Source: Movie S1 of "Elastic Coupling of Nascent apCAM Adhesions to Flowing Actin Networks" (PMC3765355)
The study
The authors place 2 µm polystyrene beads coated with the cell adhesion molecule apCAM on growth cones of cultured Aplysia bag cell neurons, hold them with optical tweezers, and measure bead motion, force and actin dynamics to study the mechanics of newly forming adhesions.

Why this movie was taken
It records bead and actin filaments together in a growth cone with no drug treatment described, with a bead held in a stationary optical trap. Left panel ("DIC"): growth cone structure and beads. Right panel ("Actin"): spinning disk confocal fluorescence of injected Alexa 594-phalloidin at low (speckle) concentration, marking actin filaments. Several beads are in view; the caption does not say which are trapped, and the trap is not marked. The caption gives 268 frames over 670 s, so about 2.5 s per frame (each appears about twice in the file); no clock is printed. Field of view 80 µm x 50 µm, which from the image proportions seems to cover both panels together (about 40 µm wide each).

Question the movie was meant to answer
How does the position of a trapped apCAM bead change over time, and how does it relate to the motion of the actin filaments in the growth cone?

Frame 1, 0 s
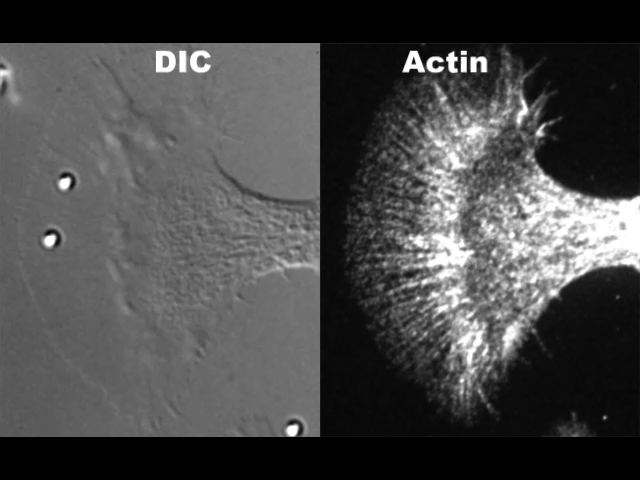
This is the growth cone of an Aplysia bag cell neuron, the motile tip that pulls the axon forward. In the thin peripheral domain, phalloidin marks radial actin bundles embedded in a finer meshwork. Behind it lies a transition zone with denser, more tangled actin, then the thicker central domain, whose granular DIC texture reflects packed organelles, leading into the axon neck. In these growth cones, other work shows that actin assembles at the leading edge and flows rearward, driven by myosin II and by the push of edge assembly; filaments of the meshwork turn over throughout the peripheral domain, while the longer-lived bundles buckle at their inner ends in the transition zone, where myosin II helps sever them (PMC3281045).

An apCAM-coated bead mimics a neighbouring cell: it can bind apCAM on the neuron's surface, which may then couple through a molecular "clutch" to the flowing actin. The stationary trap resists that pull, so bead displacement reports how strongly the young adhesion grips the flow.

At the start, the growth cone is broadly spread and its domains are well organized. Two beads lie over the peripheral domain, roughly 3–6 µm behind the leading edge, and phalloidin shows no obvious actin accumulation beneath either, so any adhesion is probably still immature. Two others lie near or beyond the growth cone's margins. One frame cannot reveal flow, or which bead is trapped.

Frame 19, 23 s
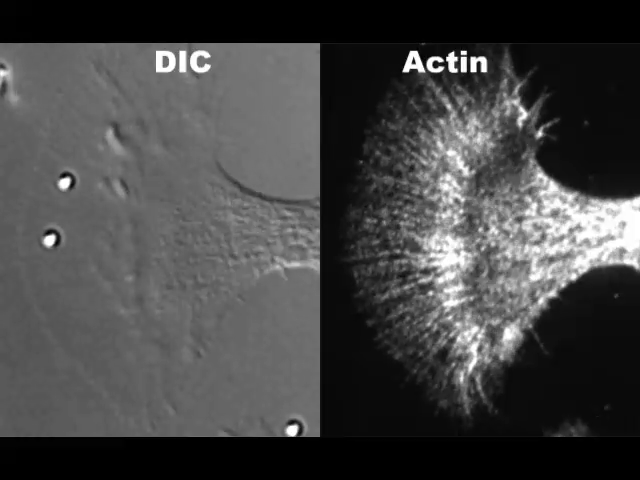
The growth cone's actin is already streaming rearward beneath both peripheral beads, and neither bead is being carried. Speckles and bundles of phalloidin near the beads travel inward at about 5.5–6 µm/min, so a firmly coupled, free bead would have moved about 2 µm in 23 s; instead both beads stay within a few hundredths of a micrometre of where they began. Any linkage must therefore be absent or slipping over the network, held against a weak pull by the trap. If only one bead is trapped, the other must be held some other way. Phalloidin shows no distinct accumulation at either bead.

The actin network keeps its radial bundles and an almost unchanged leading edge while it flows, so assembly at the edge must roughly balance rearward transport. In the transition zone behind the upper bead, two raised folds sharpen gradually in DIC, probably ruffles formed where actin is compressed and reorganized. Nothing links them to the bead.

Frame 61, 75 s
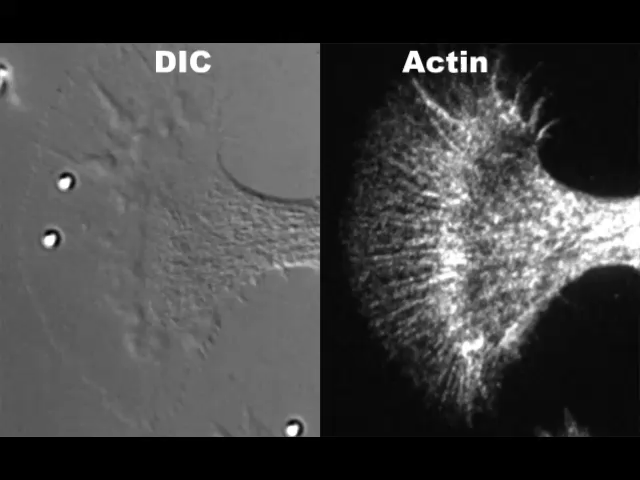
The growth cone keeps moving material rearward while the two peripheral beads stay put. Actin flows under and around both beads at about 5.5–6.4 µm/min, enough to carry a firmly coupled bead about 5 µm in this interval, yet neither shifts by more than a few hundredths of a micrometre by 75 s. With still no clear phalloidin accumulation, this favours an absent or slipping clutch whose weak pull the trap easily resists. The upper of the two folds behind the upper bead shifts about 2 µm toward the central domain by 40 s, at a pace close to the actin flow, so it is probably carried inward with the network. It then flattens and is largely gone by 58 s, as is its neighbour.

Elsewhere the actin is remodelling. On the growth cone's upper flank, a radial bundle becomes thicker and brighter from about 31 s, with a matching ridge in DIC, probably through filament bundling or lateral merging. On the opposite flank, actin condenses into a compact bright knot near the transition zone, perhaps by myosin-driven contraction. Neither site adjoins a bead, so both look like ordinary turnover rather than adhesion responses.

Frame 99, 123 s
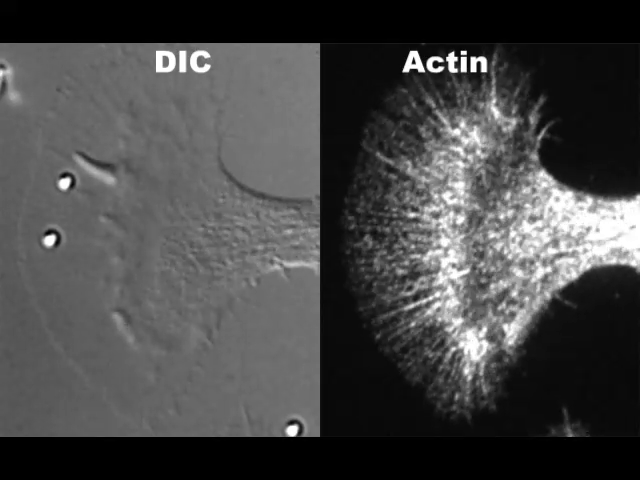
The growth cone keeps buckling and remodelling its actin behind the edge, but the two peripheral beads still do not follow it. Neither is measurably displaced by 123 s, and phalloidin shows no distinct accumulation beneath either, so there is still no sign of a strengthened clutch.

About 3 µm from the upper bead, a small fold becomes a sharp ridge roughly 6 µm long, mostly after 99 s. Phalloidin brightens in a radial bundle that roughly lines up with its outer part, suggesting that bundled actin supports the raised membrane. Local resistance at the bead could contribute, but a smaller ridge rises by 115 s on the opposite flank with no bead nearby, favouring ordinary ruffling.

The upper-flank bundle slides rearward from about 83 s and loses its identity in the transition zone by 123 s, probably carried by retrograde flow and then severed or dispersed. Behind that zone, a dimmer strip becomes more distinct, consistent with filament disassembly there.

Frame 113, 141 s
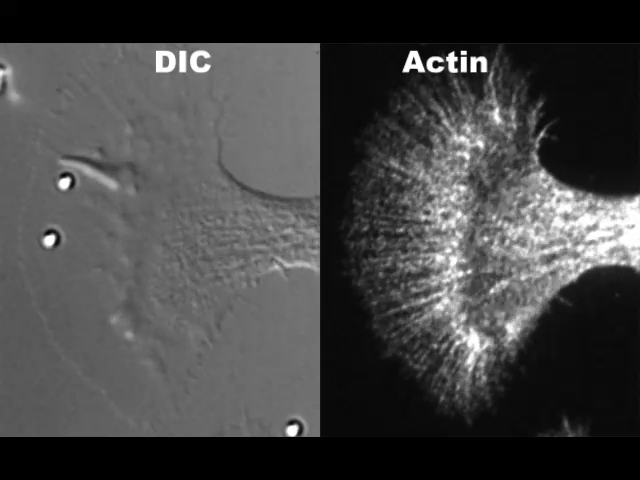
The fold beside the upper bead keeps growing, but the bead stays uncoupled. The ridge lengthens from about 6 to 8 µm, mainly after 129 s, as its outer end advances toward the leading edge and passes close to the bead. Extension against the expected rearward flow means the ridge is not simply being carried inward; more membrane and cortex are probably buckling upward. Its matching phalloidin bundle no longer stands out at 141 s, which weakens the idea that this bundle supports it, unless the raised actin has left the confocal section.

Both peripheral beads hold position without a distinct actin accumulation, so the nearby fold has not yet brought measurable clutch engagement. The smaller opposite-flank ridge collapses into remnants, confirming that such folds are transient without a bead.

In the central domain, long actin bundles fanning out from the neck become distinct at 138–141 s. Bundling or alignment could produce them, but a slight focus shift onto existing bundles is likelier given their speed and simultaneous appearance.

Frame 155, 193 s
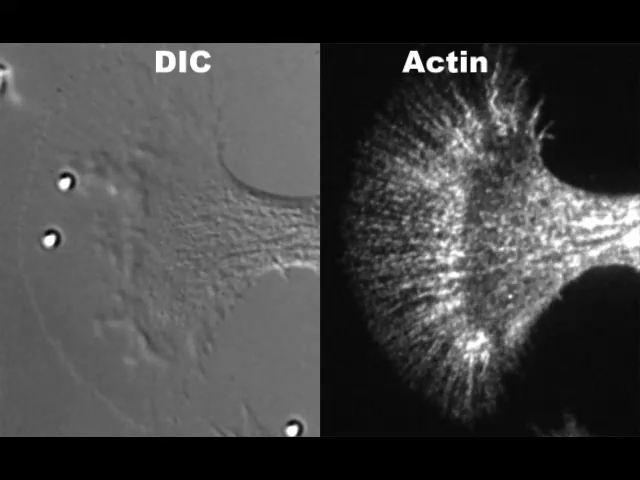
The growth cone flattens the large ridge beside the upper bead, and as it collapses the membrane briefly nudges the bead without gripping it. The ridge stays prominent to about 158 s, then bends and fades through 167–184 s, its outer part lying against the bead before only remnants are left at 193 s. At 170–173 s the upper bead shifts by about 0.15 µm, mainly sideways away from the ridge and then slightly toward the leading edge, and it is almost back by 180 s; the lower bead does not move. That direction is not the one rearward actin flow would give, so this is probably a mechanical push from the raised membrane, relaxed again by the trap, rather than a clutch pulling. Phalloidin shows no distinct accumulation at either bead. Because the ridge leaves no lasting change at the bead, an ordinary ruffle is likelier than an adhesion response.

On the opposite flank, new folds rise along the transition zone from about 158 s, near the persistent actin knot, where compression or local contraction may buckle the cortex.

Behind the transition zone, the actin-poor band broadens, probably because disassembly outpaces supply. The long bundles crossing the central domain lose definition by 158 s, keeping a focus change plausible, although real rearrangement is possible.

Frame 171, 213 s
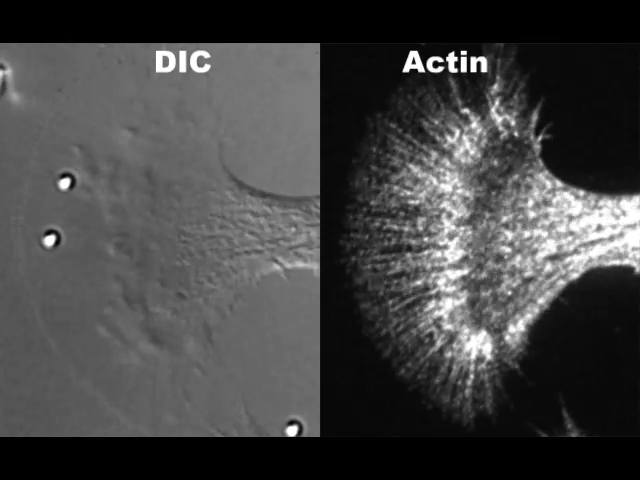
The growth cone still shows no sign of gripping either peripheral bead firmly. Both hold position through 213 s, with no distinct phalloidin accumulation beneath them, so a slipping clutch or a dominant trap remains the best reading. The last remnants of the ridge behind the upper bead fade, and the sharp folds on the opposite flank soften into low mounds after about 203 s. The membrane is relaxing, although slightly softer DIC focus may exaggerate this.

Along the concave margin of the central domain near the actin knot, a short actin strip becomes a continuous band of bundles reaching the neck, progressively from about 199 s. Local bundling, perhaps with myosin-driven alignment, could build it. However, central-domain actin brightens more widely and the thin processes of a structure outside the growth cone also sharpen by 213 s, so a shift in focal plane probably contributes. The same caution applies to the narrowing of the actin-poor band, which need not mean that filament disassembly has slowed.

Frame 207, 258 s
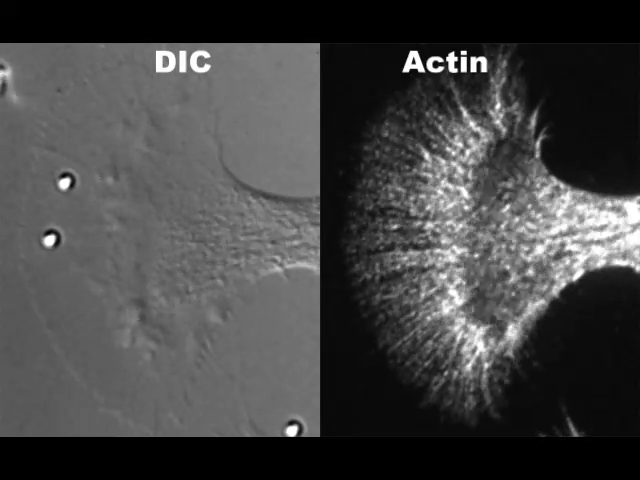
The growth cone is loosening its contracted actin knot while still gripping neither peripheral bead firmly. Both beads remain in place through 258 s, and phalloidin shows no distinct accumulation beneath them. After more than four minutes, this still fits slow clutch engagement or a trap that outweighs a weak pull, and bead position alone cannot separate the two.

On the opposite flank, the compact knot that has persisted near the transition zone stays bright to about 228 s, then becomes less compact, leaving separate radial strands by 258 s. Its filaments are probably being severed and recycled, or local myosin tension is easing. The overlying folds sharpen again around 228–236 s, then break into low irregular mounds as the knot loosens, consistent with local contraction having helped buckle the cortex.

The actin band along the concave margin also dims by 258 s. Because the wider central-domain actin and the outside processes dim too, a focal shift probably contributes, so lasting bundle assembly there now looks less likely.

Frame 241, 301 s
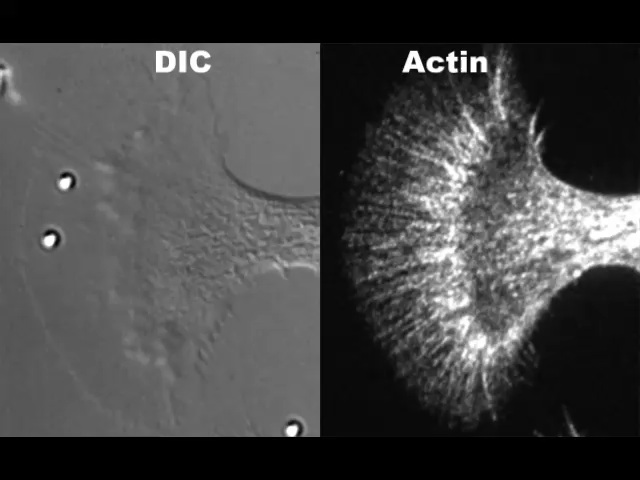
The growth cone is buckling its cortex again along the transition zone while both peripheral beads remain ungripped. Through 301 s neither bead moves measurably rearward or gathers distinct phalloidin signal, so a slipping clutch or a dominant trap still explains their stillness.

Small mounds rise behind the upper bead from about 266 s. A curved fold forms there around 287 s, then becomes a broken row of low mounds roughly 5 µm behind the bead. The network is probably being compressed where inward-moving actin meets the transition zone. Because folds there have come and gone before without moving the bead, this is not evidence of adhesion.

On the opposite flank, folds sharpen again around 272–287 s and then soften, while a compact actin knot is back by 301 s. The earlier loosening was therefore temporary, perhaps reflecting episodic myosin contraction. The folds fade as this knot brightens, which weakens the idea that knot contraction directly drives the buckling.

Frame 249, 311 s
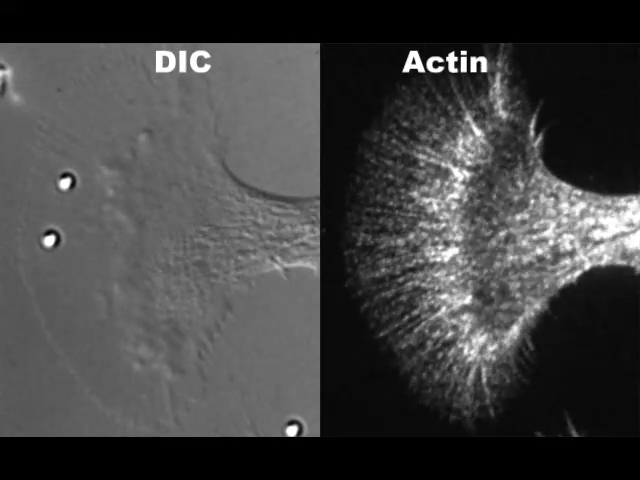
The growth cone makes its first brief pull on the upper bead and loses it. The bead slides about 0.2 µm toward the central domain by 306 s, then is back within about 0.05 µm of its holding position by 308 s, while the lower bead does not move. A gradual rearward slide ended by an abrupt return is what a few apCAM–actin linkages would give if they caught the flow, loaded against the trap and then broke. One such event is small, so a passing disturbance of the bead is also possible. Actin keeps flowing beneath at about 6 µm/min and would have carried a firmly coupled, free bead about 1 µm in these ten seconds. No distinct phalloidin signal gathers beneath either bead.

The growth cone is loosening its opposite-flank actin knot again. The knot stays bright to about 306 s, then becomes less compact and breaks into strands by 311 s. Repeated tightening and loosening would fit episodic myosin contraction with filament turnover. However, radial bundles on the upper flank look thinner and crisper as much of the transition zone dims, so a small focal shift probably contributes, and the loss of actin may be less than it looks.

Behind the upper bead, the cortex still carries a broken row of low mounds. They become smaller and more irregular without moving toward the bead, consistent with ordinary ruffle relaxation.

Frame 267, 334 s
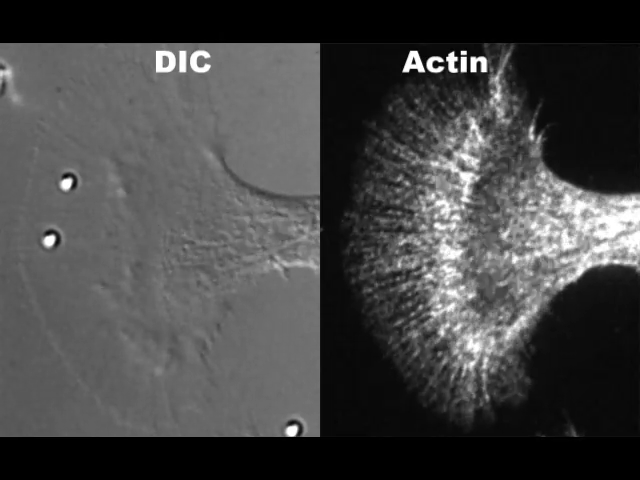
The growth cone now pulls on the upper bead again and again, without holding it. The bead slides rearward to about 0.27 µm by 321 s, drops back by 326–328 s, then slides out once more and is about 0.24 µm toward the central domain at 333–334 s. The lower bead stays within a few hundredths of a micrometre, so neither stage drift nor noise explains this, and every excursion points the way the actin flows. The likeliest reading is a load-and-slip clutch: linkages catch the actin, stretch the bead against the trap and fail. The bead falls far behind the roughly 6 µm/min flow measured beneath it, so coupling is intermittent. No distinct phalloidin accumulation accompanies it.

About 6 µm behind this bead, the cortex gathers its scattered mounds into a clearer ridge from about 322 s, probably through renewed compression at the transition zone. The opposite-flank folds soften. Near the ridge, the inner end of an upper-flank actin bundle gains a short strand running along the transition zone's rear border from about 322 s, perhaps where flowing bundles bend and compact into an arc before disassembly.

Curved central-domain bundles sharpen at 315–319 s and then blur, so a focal shift is likelier than rapid assembly and loss.

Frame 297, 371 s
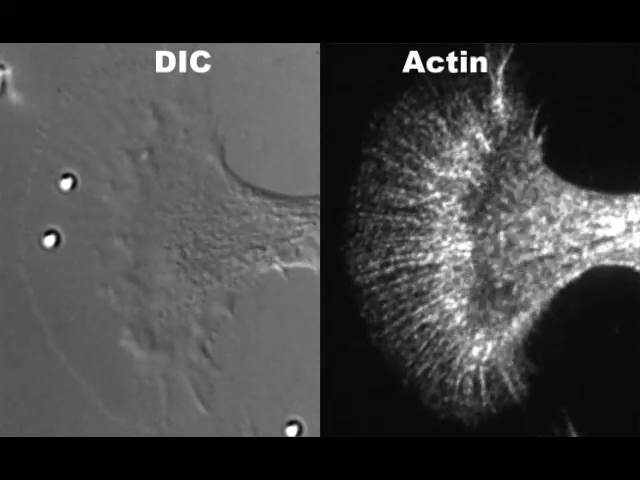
The growth cone keeps loading the upper bead and losing it. The excursion under way at 334 s collapses by 336 s, the bead slides out to about 0.34 µm by 341 s and snaps back within one frame, and smaller slides follow at 346 and 356 s. From about 363 s it creeps rearward more slowly and more persistently, reaching 0.21 µm at 371 s. Repeated slow slides with sudden returns to the same place show that the trap recentres the bead each time the linkages let go, and that the pull is rearward. The lower bead shows none of this, so the coupling is local to one bead, and phalloidin still shows no distinct accumulation at either.

Behind the upper bead, the ridge breaks into scattered mounds by about 346 s, and the short actin strand at the transition zone's rear border disperses over the same period, probably through severing and recycling. It therefore did not mature into a lasting arc.

On the opposite flank, the cortex raises a curved fold from about 353 s. Beyond it, a thin, straight DIC ridge appears by 359 s and matches a radial phalloidin bundle, so bundled filaments probably support the membrane there. Peripheral bundles sharpen broadly as central-domain texture also changes, so a focal shift may exaggerate any new bundling.

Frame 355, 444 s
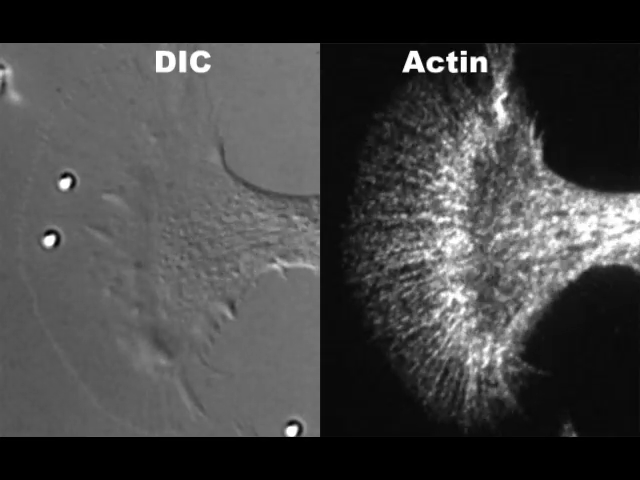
The growth cone loads the upper bead several more times while it compacts actin along its transition zone. The slow creep carries the bead to about 0.37 µm rearward at 376 s before it snaps back by 381 s. Shorter slides reach 0.25 µm at 403 s and 0.37 µm at 436 s, each followed by a return, and the bead is close to its holding position at 444 s. The linkages thus still fail well before the bead escapes the trap. The lower bead stays put, and neither gathers a distinct phalloidin signal.

From about 395–408 s, transition-zone actin gathers into two bright clumps that last to 444 s, probably where incoming bundles are compressed and contracted by myosin before disassembly. Two short oblique folds then rise roughly 6 µm behind the beads, from about 432 s; they resemble earlier ruffles.

Along the upper margin, a bright actin strand thickens and kinks from about 420 s, as a bundle might under compression. On the opposite flank, the rear margin extends a thin actin-containing spike by about 395 s, probably a filopodium or retraction fibre. The straight ridge there persists, although its matching radial bundle becomes harder to single out.

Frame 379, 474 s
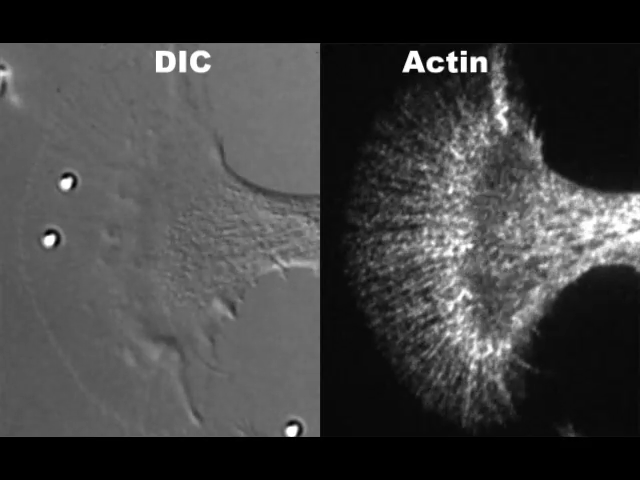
The growth cone grips the upper bead harder for a while as its compacted transition-zone actin loosens. The bead sits quietly at its holding position to about 461 s, then slides rearward to about 0.38 µm by 468–470 s. It drops only part of the way, to about 0.12 µm at 471 s, and is already sliding out again at 474 s. A partial drop suggests that some linkages break while others hold, so several bonds probably share the load. The lower bead stays put, and phalloidin shows no distinct accumulation.

Of the two bright clumps in the transition zone, the central one spreads out by about 454 s. The other thins into a crooked strand by 474 s, probably because severing and recycling outpace new delivery. The actin-poor band behind them looks wider at the end, but central-domain actin also changes texture, so a small focal shift may exaggerate the loss. The two oblique folds behind the beads go too: the lower breaks into mounds by about 454 s, and the upper fades after 459 s, as earlier ruffles did.

On the opposite flank, a curved fold sharpens at 474 s and now joins the straight ridge, suggesting that buckling there is spreading along one continuous crease.

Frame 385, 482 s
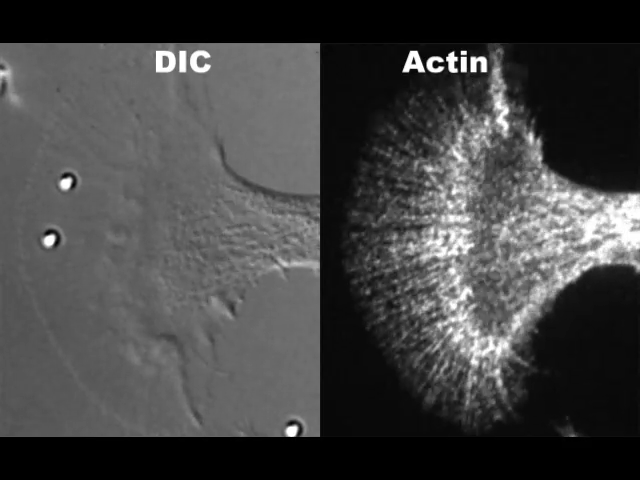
The growth cone pulls the upper bead farther than at any earlier time, then loses it again. The bead reaches about 0.45 µm toward the central domain at 478 s, slips to about 0.16 µm by 481 s and is nearly back at its holding position by 482–483 s. The return takes two steps, as if the linkages failed in groups. The outward slide runs at about 3 µm/min, roughly half the local actin flow, so the clutch slips or stretches even while it pulls. The lower bead holds still, with no distinct phalloidin accumulation at either.

The crooked transition-zone strand keeps its kink through about 479 s, then shortens and dims by 482 s, consistent with continued severing of compacted actin. On the opposite flank, the curved fold shrinks and softens while the straight ridge remains, so the buckling is not spreading along the crease as I suggested at 474 s.

In the central domain, aligned bundles and the concave-margin band become clearer by 482 s, as DIC texture there also sharpens. Such simultaneous change within seconds favours a small focal shift over new bundle assembly.

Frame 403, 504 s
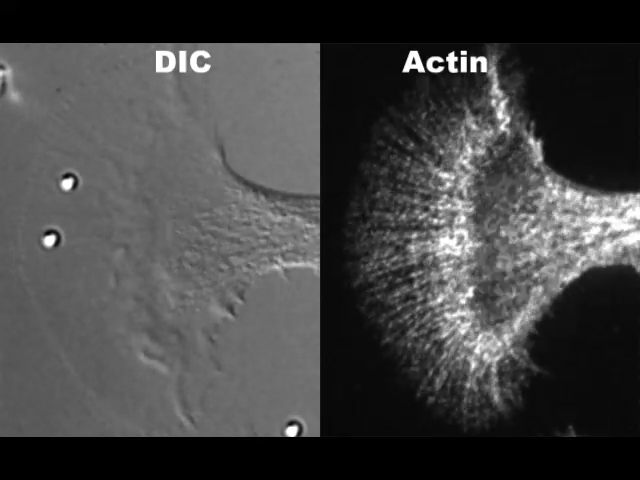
The growth cone starts another pull on the upper bead while recompacting actin in its transition zone. The bead stays near its holding position to about 496 s apart from one small slide, then moves steadily rearward to about 0.35 µm by 503–504 s, at roughly 2–3 µm/min. Actin beneath it flows at about 6 µm/min, so the linkages are loading the bead while slipping or stretching. The lower bead stays put, and neither shows a distinct phalloidin accumulation.

The diffuse central patch of the transition zone gathers into a tighter clump by about 489–493 s and stays compact to 504 s, probably as inward-moving bundles are compressed, perhaps with myosin contraction, faster than severing disperses them. Behind it, the actin-poor band darkens and widens, mostly after 497 s, consistent with disassembly there. Because central-domain and neck actin dim too, a small focal shift may exaggerate the loss.

On the opposite flank, irregular mounds merge into one curved fold from about 489 s, which is sharp by 504 s, while the straight ridge beside it bends and softens. Buckling has therefore moved to a neighbouring patch of cortex rather than simply fading.

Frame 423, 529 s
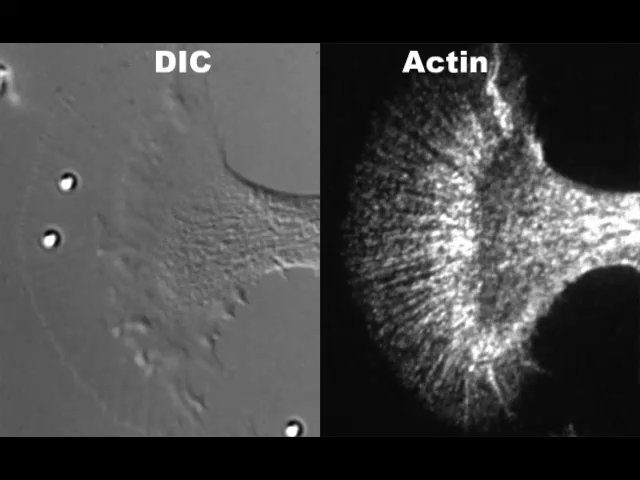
The growth cone loses the upper bead again and makes two weaker pulls on it. The ramp that began before 504 s peaks near 0.4 µm at 506–507 s, and the bead snaps back within a frame or two, by 508 s. Slides of only about 0.2 µm follow at 521 and 528 s. Linkage strength is therefore not simply building from one attempt to the next. The lower bead stays put, and phalloidin shows no distinct accumulation at either.

The bright central clump in the transition zone persists through the interval, though it merges more smoothly into the neighbouring band at 529 s. Behind it, central-domain actin breaks the actin-poor band into two pockets from about 513–517 s, and a narrower band remains at the end. Filaments may be extending or moving forward, but DIC texture and the leading edge also sharpen at 529 s, so improved focus probably contributes. The widening at 504 s was therefore not sustained clearance.

On the opposite flank, the curved fold breaks up after 513 s, leaving separate short ruffles nearer the beads by 529 s, as buckling shifts to neighbouring cortex.

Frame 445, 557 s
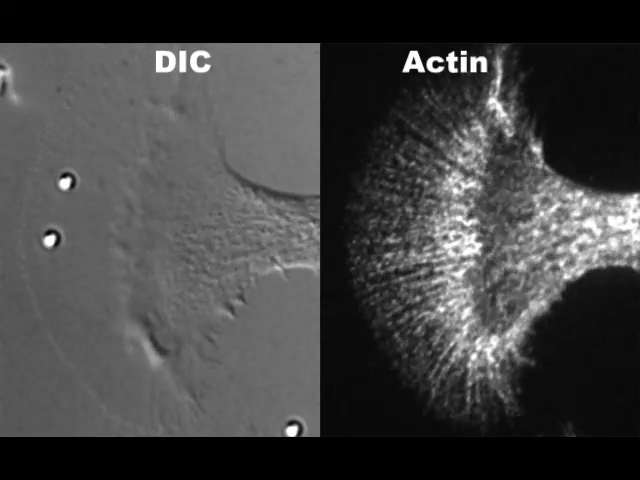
The growth cone sweeps its folds rearward while still catching and dropping the upper bead. The low mounds behind the beads shift about 2 µm toward the central domain, fairly steadily, as they flatten. That pace, roughly 4–5 µm/min, matches the actin flow in the transition zone, about 5 µm/min, so the mounds are probably carried by the network. Over the same 28 s the upper bead makes two modest slides, to about 0.28 µm at 539 s and 0.16 µm at 554 s, and returns each time; near its holding position at 557 s, it is still only intermittently gripped. The lower bead stays put, with no distinct phalloidin accumulation at either.

On the opposite flank, the short ruffles join into one ridge by 543 s, which deepens nearer the central domain by 557 s while the straight ridge beyond it fades. Inward-moving cortex is probably piling up at the transition zone there.

The transition-zone clump is brightest around 538–548 s, then thins into strands. Behind it, the two pockets rejoin as a broad actin-poor band by 557 s, consistent with disassembly, though coarser central-domain texture suggests a focal shift contributes.

